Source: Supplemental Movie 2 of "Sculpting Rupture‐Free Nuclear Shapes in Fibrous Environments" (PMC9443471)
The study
The authors make suspended polystyrene fibre networks with controlled diameters, coat them with fibronectin, add cells, and ask how fibre diameter and arrangement affect cell shape, contractile force and the nucleus. The networks are also built to act as force sensors: thin fibres are fused at both ends to thick support fibres.

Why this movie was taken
It is one of a set comparing fibre diameters (200, 350 and 800 nm); the label says this one is 200-200 nm, meaning a cell on two 200 nm fibres. Cells are C2C12 mouse myoblasts according to the related figure; the movie itself does not name them. There is one panel of label-free greyscale light microscopy (20x objective), with no fluorescent marker. Thin horizontal lines are the 200 nm fibres, about 10-12 µm apart by design; vertical lines at the left and right edges, marked 2000 nm, are the support fibres, about 250 µm apart. A droplet of suspended cells is added at the start. The printed clock (h:min) runs from 00:00 to 01:00; the stated interval is 1-3 min. Scale bar 50 µm.

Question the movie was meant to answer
Over the first hour, how do the size and outline of a cell on two thin fibres change, if at all, and does anything happen to the fibres?

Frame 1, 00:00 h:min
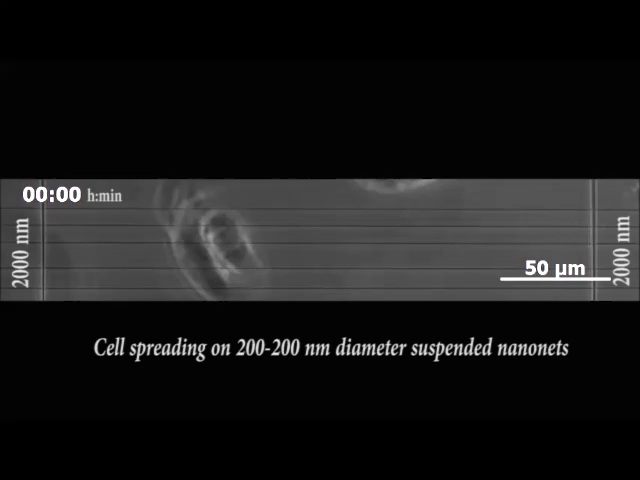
The system is a muscle precursor cell, probably a C2C12 myoblast, meeting a fibronectin-coated scaffold that offers only thin, suspended lines to hold. In myoblasts generally, integrins bind fibronectin and recruit talin, vinculin and other adhesion proteins. Actin polymerisation then pushes the membrane along the adhesive surface, while myosin II pulls on the new adhesions. A cell on two fibres can anchor only along these strips, so its body must bridge the gap between them. Because the 200 nm fibres are fused to stiff supports, a contracting cell should bow them inward, and that deflection reports its force (the principle of nanonet force microscopy, PMC9982589). The experiment asks how the cell enlarges and changes outline in the first hour, and when, if at all, it starts to pull.

At 00:00, no cell shows clear attachment. The material in the left part of the span is a broad, blurred, ringed outline crossing several fibres, and another lies at the upper edge. These are probably cells, or small clumps of cells, from the droplet lying out of the fibre plane, so their apparent size is not a spread area. The fibres run sharp and straight between the supports, even past the blurred outline, so no measurable inward pull is visible yet. This is the unloaded baseline.

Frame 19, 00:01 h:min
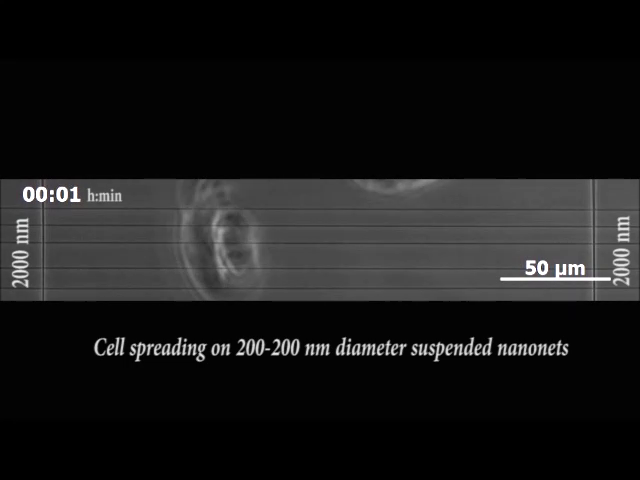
The cell has not yet engaged the fibres and is probably still suspended above or below them. Within a minute its blurred outline swings from oblique to nearly upright and shifts several micrometres along the fibres, while staying ringed and out of focus. Inner and outer contours reorient together, which fits a loose body turning and drifting in the settling droplet better than actin-driven spreading. Spreading should instead produce a sharp edge advancing along particular fibres. Some of the apparent shape change may come from a changing focal height, so it cannot be read as growth.

The fibres passing through the outline stay straight and in place, so the cell exerts no detectable pull on them. Brief integrin contacts with fibronectin could already be forming, but any tether is evidently too weak or too slack to stop this turn. The cell at the upper edge moves only slightly and also shows no clear attachment.

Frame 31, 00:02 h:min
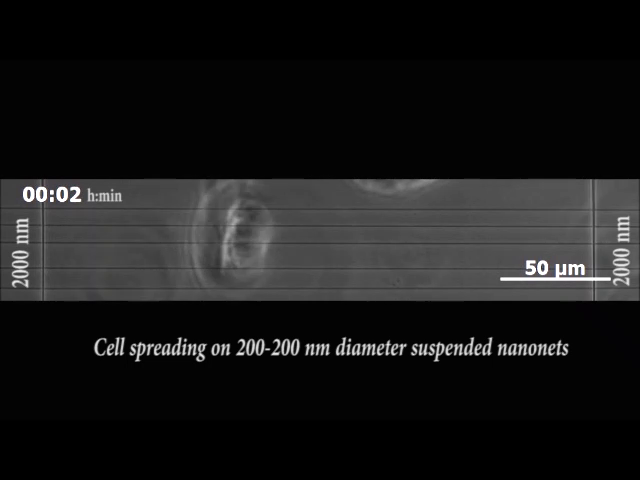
The cell is still unattached and appears to be carried by the fluid. Its ringed, blurred body moves another 5-6 µm along the fibres in about a minute, and its long axis tips past upright to lean the opposite way. Adherent myoblasts generally crawl at around 1 µm/min or less, and only after building adhesions. Inner and outer contours shift together, so passive drift and rolling remain the likelier cause than actin-driven protrusion.

The outline does not widen along any fibre, and no sharp lamella or pointed extension forms where it crosses one. The fading of its upper portion is probably the body tilting or changing height, not retraction. The fibres stay straight beneath it, so no actomyosin pull is detectable. Integrins could still be making short-lived contacts, but none holds the cell in place. The cell at the upper edge barely moves, which could mean weak tethering or simply less local flow; label-free contrast cannot separate these.

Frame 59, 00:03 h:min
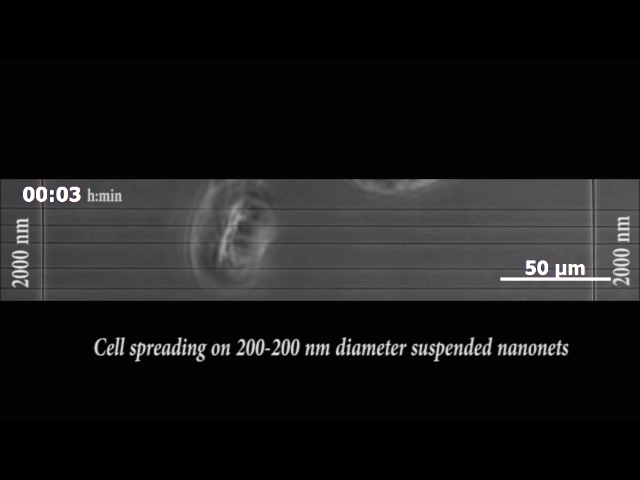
The cell is still loose and turning, but its drift has slowed sharply. The bright ridge along its body tilts by roughly another 10°, in the same direction as before, with its two ends moving opposite ways. Its centre shifts by only about 1-2 µm, compared with 5-6 µm in the previous minute. The body seems to be pivoting nearly in place rather than being carried along the fibres.

The droplet's flow may be dying down, or the cell may have neared the fibre plane and met drag or a first weak integrin-fibronectin tether. A tether near its centre could slow drift while permitting rotation, but the frames do not show one. The cell remains ringed and blurred, no edge sharpens or advances along a fibre, and the fibres stay straight, so neither actin-driven spreading nor myosin pulling is detectable.

The cell at the upper edge hardly moves. Fainter, far-out-of-focus rings elsewhere in the span disappear, probably other suspended material still drifting.

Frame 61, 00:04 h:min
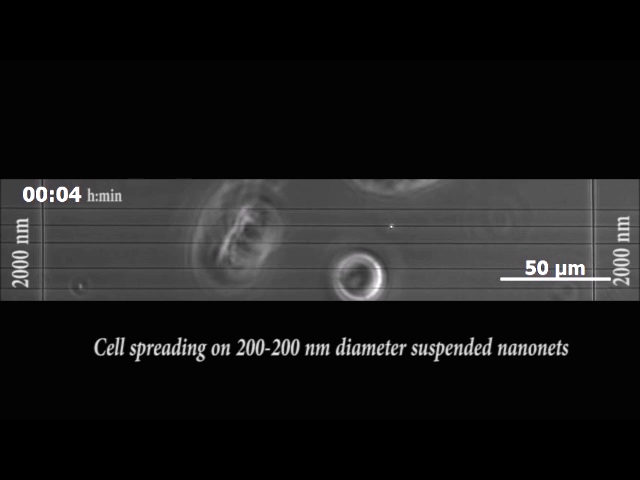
A second cell has arrived near the middle of the span, and it lies across the two lowest fibres, which makes it the better candidate for the two-fibre spreading this movie follows. It was absent a minute earlier, so settling or flow brought it in; in general, suspended cells sink several micrometres per second. It is nearly circular, about 20 µm across including its blurred rim. A round outline is expected of a suspended cell, whose actomyosin cortex and membrane tension resist deformation before adhesions form.

The two fibres cross its image about 9 µm apart and stay straight, so it exerts no detectable pull. Integrins may be making first contacts with fibronectin, but overlap in the image does not prove touching. No lamella extends along either fibre.

The earlier cell keeps tilting the same way and shifts only a few micrometres, still blurred and apparently loose. My notes treated it as the main subject, probably wrongly.

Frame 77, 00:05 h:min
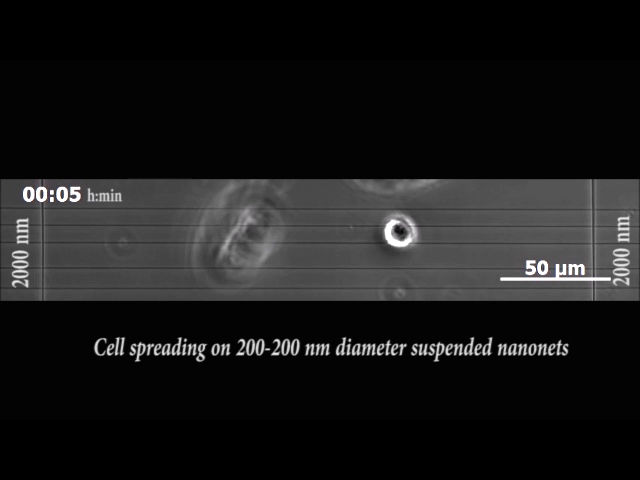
A rounded cell has now come close to the fibre plane, across the second and third fibres from the top, which are about 8 µm apart. It could be gripping both at once, but first integrin-fibronectin contacts cannot be seen without a label. Its bright body is about 13 µm across, or 16 µm with its halo, and its edge is far crisper than that of the cell seen a minute ago. The smaller size is probably better focus rather than contraction.

The cell on the two lowest fibres is gone, so I was wrong to favour it as the spreading candidate: it was not firmly attached. It may have been carried about 28 µm to this new site, or this may be a different cell; the images do not link them. Either move is far too fast for crawling.

The cell is still round, with no lamella along either fibre, and both fibres stay straight, so neither spreading nor pulling is detectable. The large blurred cell has almost stopped turning.

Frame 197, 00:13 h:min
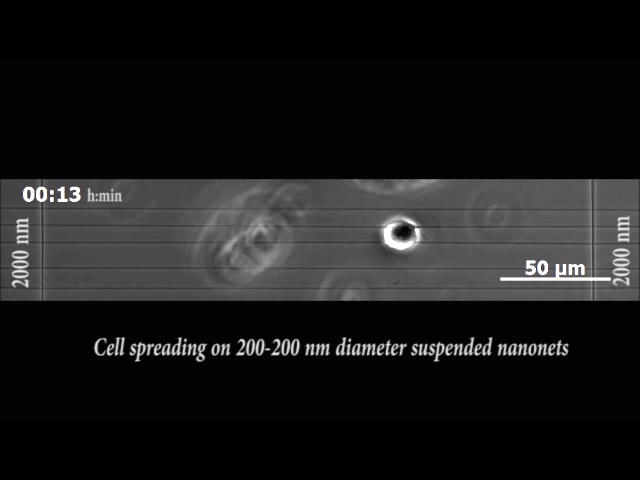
The rounded cell has now anchored to its two fibres, is beginning to spread along them, and has already started to draw them together. It stays at the same site for eight minutes while faint suspended material comes and goes around it, so adhesion is the likeliest reason it holds, probably through integrins bound to fibronectin. Until about 00:10 it remains nearly circular. By 00:11 its edge starts to sharpen at the fibre crossings, and by 00:13 it is drawn out into blunt corners there.

Its length along the fibres, halo included, grows from about 15 to 17 µm, mostly in the last two to three minutes, while its width across them stays near 15 µm. Actin polymerisation guided by the fibres probably drives this growth. The larger dark centre may reflect flattening or a height change, so it is weaker evidence.

The two fibres, 7.9 µm apart before loading, come about 0.3 µm closer beside the cell within a minute of its arrival, hold there to 00:10, then close to about 7.2 µm by 00:13 as the corners form. Neighbouring fibres do not follow, so the cell is loading its own pair. The first small step could come simply from membrane adhering around the fibres; the later closing fits an early actomyosin pull, though no marker separates the two. The large blurred cell or clump still tilts slowly and shows no spreading.

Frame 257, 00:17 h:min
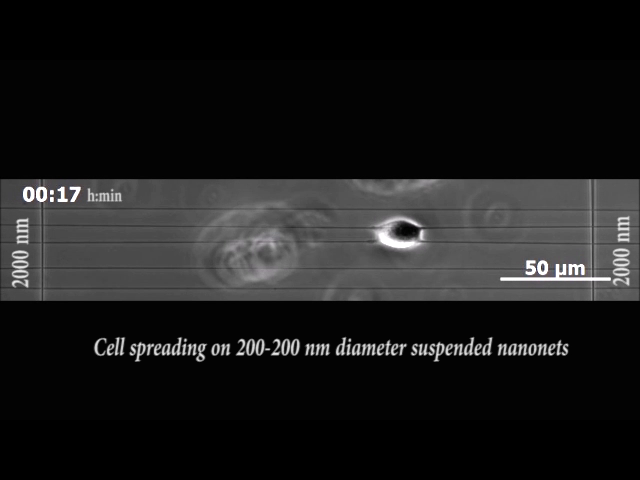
The anchored cell is now spreading in both directions along its two fibres, turning from a nearly round body into a spindle. Halo included, its length rises from about 17 to 22 µm while its width stays near 14-15 µm. Blunt corners sharpen at the fibre crossings first, and growth speeds up from about 0.4 to nearly 2 µm/min. The end toward the farther support gains about 3 µm and the other about 1.5 µm, while the width holds, so the cell is extending rather than crawling or being stretched by flow. Actin polymerisation at both ends, stabilised by new integrin adhesions, is the likely driver. The fibres offer adhesion only along their length, which would explain the one-axis growth.

As it elongates, the cell visibly hauls its fibres together: their spacing beside it falls from about 7.2 to 6.2 µm, nearly 1 µm inward for each fibre from rest, while the neighbouring fibres stay straight. Early actomyosin tension across the cell is the likeliest cause, so pulling grows together with spreading rather than after it. The thinning bright rim fits flattening, though focus also affects it.

The large blurred cell or clump keeps tilting without spreading.

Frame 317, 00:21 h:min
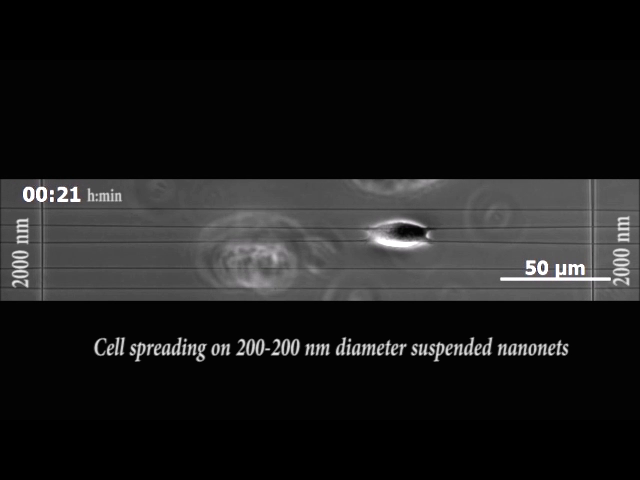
The anchored cell keeps extending from both ends and is settling into a two-fibre spindle. Halo included, its length rises fairly steadily from about 22 to 29 µm; the end toward the farther support gains about 4 µm and the other about 3 µm. That is 1 µm/min or less per end, a rate compatible with actin-driven protrusion. Its width slips from about 15 to 13-14 µm, so the rounded body is probably flattening and feeding cytoplasm and membrane toward the ends.

At the end nearer the closer support, the membrane is drawn along both fibres while its edge curves inward between them. Adhesion at the fibres and tension in the unsupported edge would give this shape.

The cell pulls its fibres steadily closer, from about 6.2 to 5.8 µm apart beside it, so each is now bent inward by roughly 1 µm. Load on the fibres is therefore rising while the cell spreads, as expected if more adhesions and actomyosin are being engaged; in fibroblasts on suspended fibres, contractile force also climbs during spreading (PMC12557527).

The large blurred cell or clump shifts about 4 µm across the fibres, mostly in the last two minutes, without dragging them, so it remains ungripped.

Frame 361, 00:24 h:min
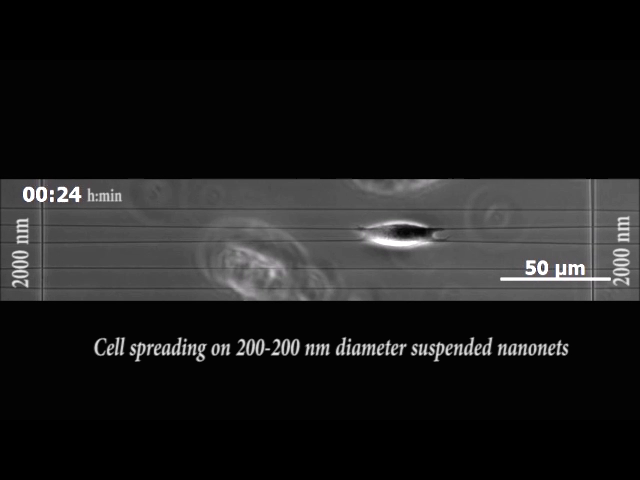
The anchored cell has sped up its elongation, to its fastest pace so far, and is becoming a narrow two-fibre spindle. Between the inward-curving edges at its two ends, it lengthens from about 29 to 36 µm in three minutes, over 2 µm/min, while its width slips from about 13 to 12 µm. These edges advance almost equally, by about 3.5 µm at each end, so the cell is spreading rather than migrating. The asymmetry lies in thin arms: at the end nearer the closer support they shoot several micrometres ahead along both fibres, giving a fork with a concave edge between. Actin-driven protrusion probably outruns the earlier pace because new adhesions stabilise each advance, while the flattening body supplies membrane and cytoplasm. The fork supports the earlier idea that adhesion guides the front while the unsupported edge stays taut.

The cell also keeps increasing its hold on the fibres: they close from about 5.8 to 5.4 µm apart beside it, about 1.3 µm inward for each. Fast protrusion and growing actomyosin tension therefore appear to proceed together.

The large blurred cell or clump tilts further and drifts across the fibres without bending them, so it still shows no grip.

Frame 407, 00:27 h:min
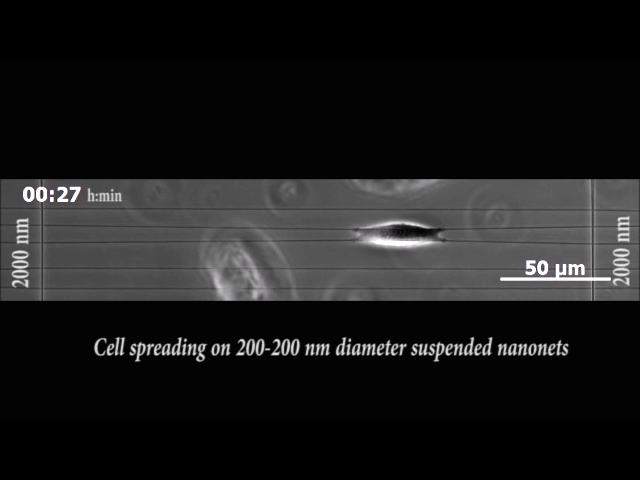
The anchored cell's body catches up with its leading arms. The thin arms at the end nearer the closer support shorten by about 2-3 µm between 00:24 and 00:25, then partly re-extend, so the longest tip-to-tip span hardly changes. Meanwhile the concave edges between the fibres keep advancing, by nearly 3 µm at the end toward the farther support and about 2 µm at the other, lengthening the bridging body from about 36 to 41 µm. Some of the earlier burst was therefore exploratory protrusion that did not hold, probably because its newest adhesions were weak, while the adhesions that did hold let the sheet between the fibres fill forward.

The dark body now reaches closer to both ends, and both show concave edges between the fibres. Cytoplasm is probably moving into the arms as the body flattens, with width slipping to about 11 µm. Taut edges between paired anchors now appear at both ends.

The cell continues to draw both fibres in, from about 5.4 to 5.1 µm apart beside it, or roughly 1.4 µm each. Its pull is still growing even as the arms hesitate. The large blurred cell or clump turns about 20-30° without bending its fibres, so it remains ungripped.

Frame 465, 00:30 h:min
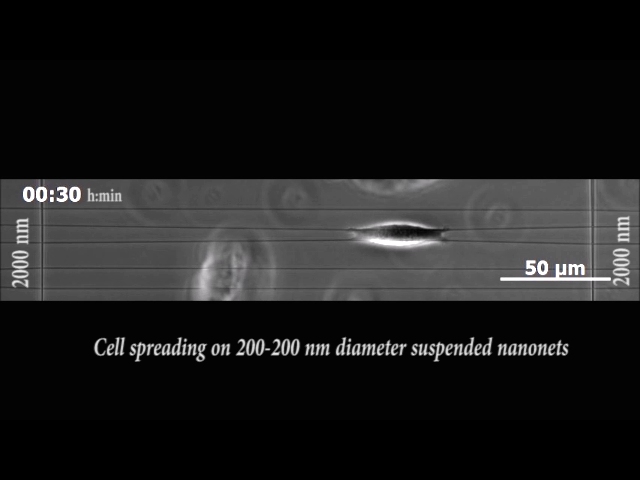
The anchored cell keeps elongating at both ends, but more slowly than in its fastest phase. Between its concave end edges, its length rises from about 41 to 44 µm while its width stays near 11 µm. The end facing the farther support gains about 2 µm and the other about 1 µm, where thin arms still probe along the fibres. Neither end retracts overall, so the cell is still spreading, without a lasting front and rear. Actin-driven protrusion is probably now limited by how fast new adhesions and cytoplasm consolidate the arms. The dark body tapers further into both ends, probably as cytoplasm and membrane redistribute outward.

The cell tightens its pull a little more: both fibres close from about 5.1 to 4.75 µm apart at its ends, some 1.6 µm inward for each. Deflection is therefore still rising as spreading slows, which fits continued build-up of actomyosin tension.

The large blurred cell or clump turns further, mainly in the first two minutes. The gripped pair slopes past it toward the spread cell, but the two lower fibres crossing it stay undeflected, so it still shows no grip.

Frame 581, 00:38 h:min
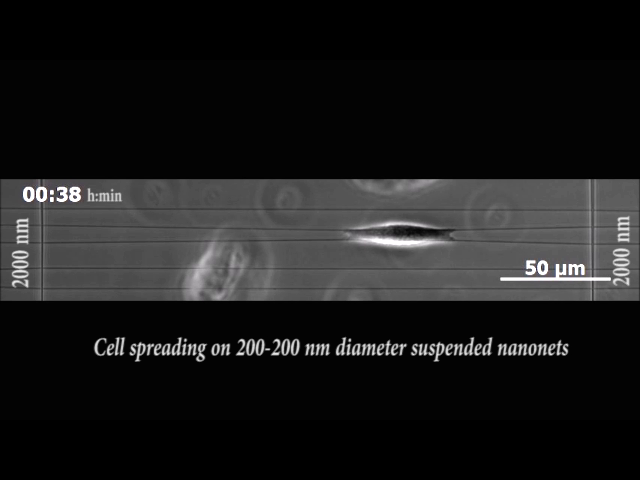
The anchored cell keeps spreading as a two-fibre spindle, at a gradually falling pace. Between its end edges it lengthens from about 44 to 51 µm in eight minutes, roughly 0.8 µm/min in total, while its width stays near 11 µm. Both ends contribute about equally, near 0.4 µm/min each, so front-rear polarity is still absent. Protrusion probably slows as the rounded body's readily available membrane is used up and rising tension resists actin polymerisation; limited new adhesion could do the same.

The cell's hold on its fibres reaches a plateau. Their spacing at the cell ends falls from about 4.75 to 4.5 µm by 00:33, about 1.7 µm inward for each fibre, and then stays there. Actomyosin tension has probably come close to balance with the restoring pull of the stretched fibres, after rising through the fast phase of spreading. The forked, concave ends fit continued tension between paired anchors.

The large blurred cell or clump tilts and drifts only a few micrometres. The two lower fibres crossing it stay straight, so it still shows no grip.

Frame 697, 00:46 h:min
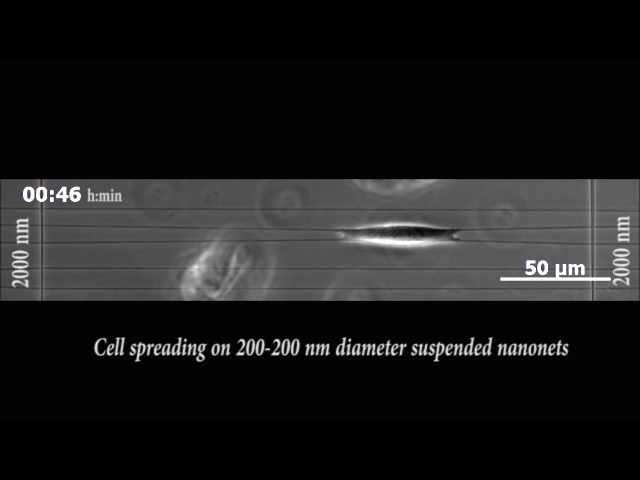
The anchored cell is still spreading from both ends, a little more slowly than before. Its length between the end edges rises from about 51 to 55 µm, about 0.6 µm/min in total, while its width slips from about 11 to 10 µm. Each end creeps out by about 2-3 µm, and neither pauses long enough to be told from measurement scatter. A smooth slowing shared by both ends fits a whole-cell limit, such as membrane supply, cortical tension or the rate of new integrin adhesion, better than one end switching on as the other stalls. The dark body lengthens as it narrows, so cytoplasm probably keeps moving outward.

Both tips stay forked and concave. The fibres hold their spacing at the cell ends, near 4.5-4.6 µm, so the inward pull built up earlier is maintained without visible increase.

The large blurred cell or clump tilts slightly, then nearly stops, without bending the lower fibres that cross it. The bright spot on its edge at 00:46 is probably a drifting particle, not spreading.

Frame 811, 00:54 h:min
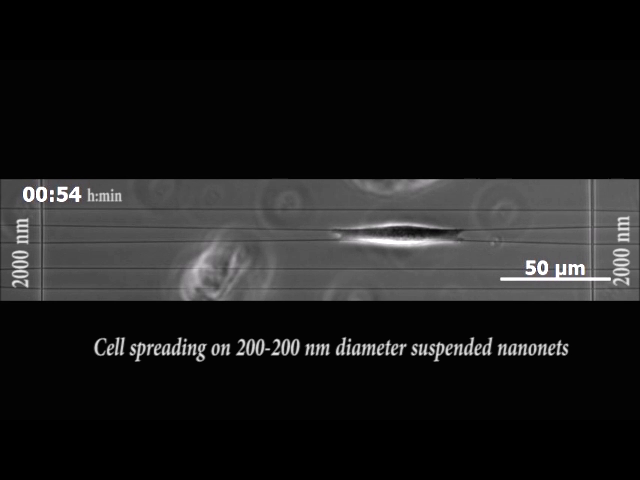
The anchored cell keeps spreading from both ends, but gradually, as a now-established two-fibre spindle. Between its end edges it lengthens from about 55 to 58-59 µm in eight minutes, roughly 0.4 µm/min in total, while its width stays near 10 µm. Both ends creep out at the same rate, about 0.2 µm/min each, so the cell has still not committed to a front and rear. Actin-driven protrusion probably continues at the tips, while adhesion turnover and cortical tension set its slow pace.

Both fibres still converge on the tips, and their spacing there holds near 4.5-4.6 µm. The cell is therefore lengthening under a sustained, roughly constant deflection. Because its anchors are moving toward the supports, where a fibre is harder to bend, holding the same deflection would take slightly more force.

The large blurred cell or clump is almost still, yet the lower fibres crossing it stay straight. Its stillness could mean calmer fluid or weak tethering, and does not show spreading.

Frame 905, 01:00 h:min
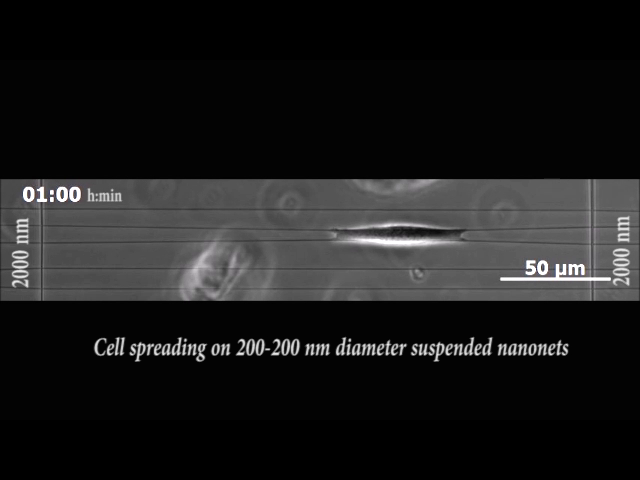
The anchored cell is elongating only slowly and is holding its two-fibre spindle under tension. Its length gains about 2 µm in six minutes, roughly 0.3 µm/min in total and shared about equally by both ends, to about 61 µm; its width stays near 10 µm. This continues the smooth slowing seen since the fast phase, so protrusion is probably approaching balance with cortical tension and adhesion-limited advance but has not stopped. Both tips remain forked and concave, and neither end retracts, so no front and rear have emerged.

Only the two gripped fibres slope toward each other, from about 7.9 µm apart at the supports to about 4.5 µm at the tips, while neighbouring fibres stay straight. That is about 1.7 µm of inward deflection for each fibre, unchanged since about 00:33, fitting sustained actomyosin pull.

Over the hour, the cell lengthened roughly fourfold from its rounded state, while the large blurred cell or clump never visibly gripped.

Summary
A suspended muscle precursor cell, probably a C2C12 myoblast, attaches to two fibronectin-coated fibres, spreads along them and pulls them together. Integrins, actin polymerisation and myosin II are the likely machinery; none is labelled here. A rounded cell sits across the two fibres from 00:05 and stays nearly circular until about 00:10. By 00:13 it forms blunt corners at the fibres, and by 00:21 it is a 29 µm spindle. It grows fastest, over 2 µm/min, between 00:21 and 00:24, then slows smoothly: 44 µm at 00:30, 51 µm at 00:38 and about 61 µm at 01:00. Width falls from about 15 to 10 µm as the body probably flattens and moves cytoplasm outward. Both ends advance together, so the cell lengthens without travelling. The fibres begin to close within a minute of contact, converge steadily from about 00:11 to 00:33, and then hold, fitting an actomyosin pull that builds during spreading and is sustained. A large blurred cell or clump never visibly grips, and the round cell at 00:04 cannot be linked to the one that spread.

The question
The cell lengthens roughly fourfold, from 15 to about 61 µm, and narrows by about a third. Its outline changes from a circle (00:05-00:10) through a blunt spindle (00:21) to a long spindle with concave, forked ends (00:30, 01:00). Projected area probably rises about two- to threefold, a rough estimate that includes the halo. The two gripped fibres bend inward: 7.9 µm apart at rest, they are about 7.2 µm apart beside the cell at 00:13, 6.2 at 00:17, 5.4 at 00:24, 4.75 at 00:30 and 4.5-4.6 from 00:33 to 01:00, or about 1.7 µm of deflection each. Neighbouring fibres stay straight.

The movie answers clearly for outline and for the timing and size of the deflection. Force itself would need the fibres' stiffness and tension, and the cause of the pull is not reported. One cell cannot show any effect of fibre diameter.

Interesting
1. Both ends advance at nearly equal rates and slow together, and the cell's midpoint stays within about 1 µm from 00:21 to 01:00. Only thin arms briefly overshoot and shorten, at 00:24-00:25. A shared limit such as membrane tension may couple the ends and delay polarity. The symmetry is well supported; the cause is a guess. Tracking both ends in many cells with a membrane-tension probe, with and without Rac inhibition, would test it.

2. Fibre deflection rises during the fastest spreading and levels off while the cell still lengthens from about 48 to 61 µm. On flexible fibronectin pillars, fibroblasts instead keep traction low during fast spreading and raise it sharply afterwards (PMC2581916), whereas fibroblasts on suspended fibres build force as they spread (PMC12557527). Force may still creep up here during the plateau, because the anchors move nearer the supports and the fibres' slope on the shorter side steepens by roughly 15%. The deflection curve is certain, the force trend is not. Fibre calibration and blebbistatin would separate myosin pull from membrane adhesion and cortical tension.

3. The cell stays round for at least five minutes at its site before its edge sharpens, yet the fibres move about 0.3 µm closer within a minute of contact. The lag may be the time needed to build adhesions, and the first step may be membrane wrapping rather than contraction. The lag and the step are fairly certain, their causes are not. Imaging paxillin and actin while varying fibronectin density or blocking integrins would test it.

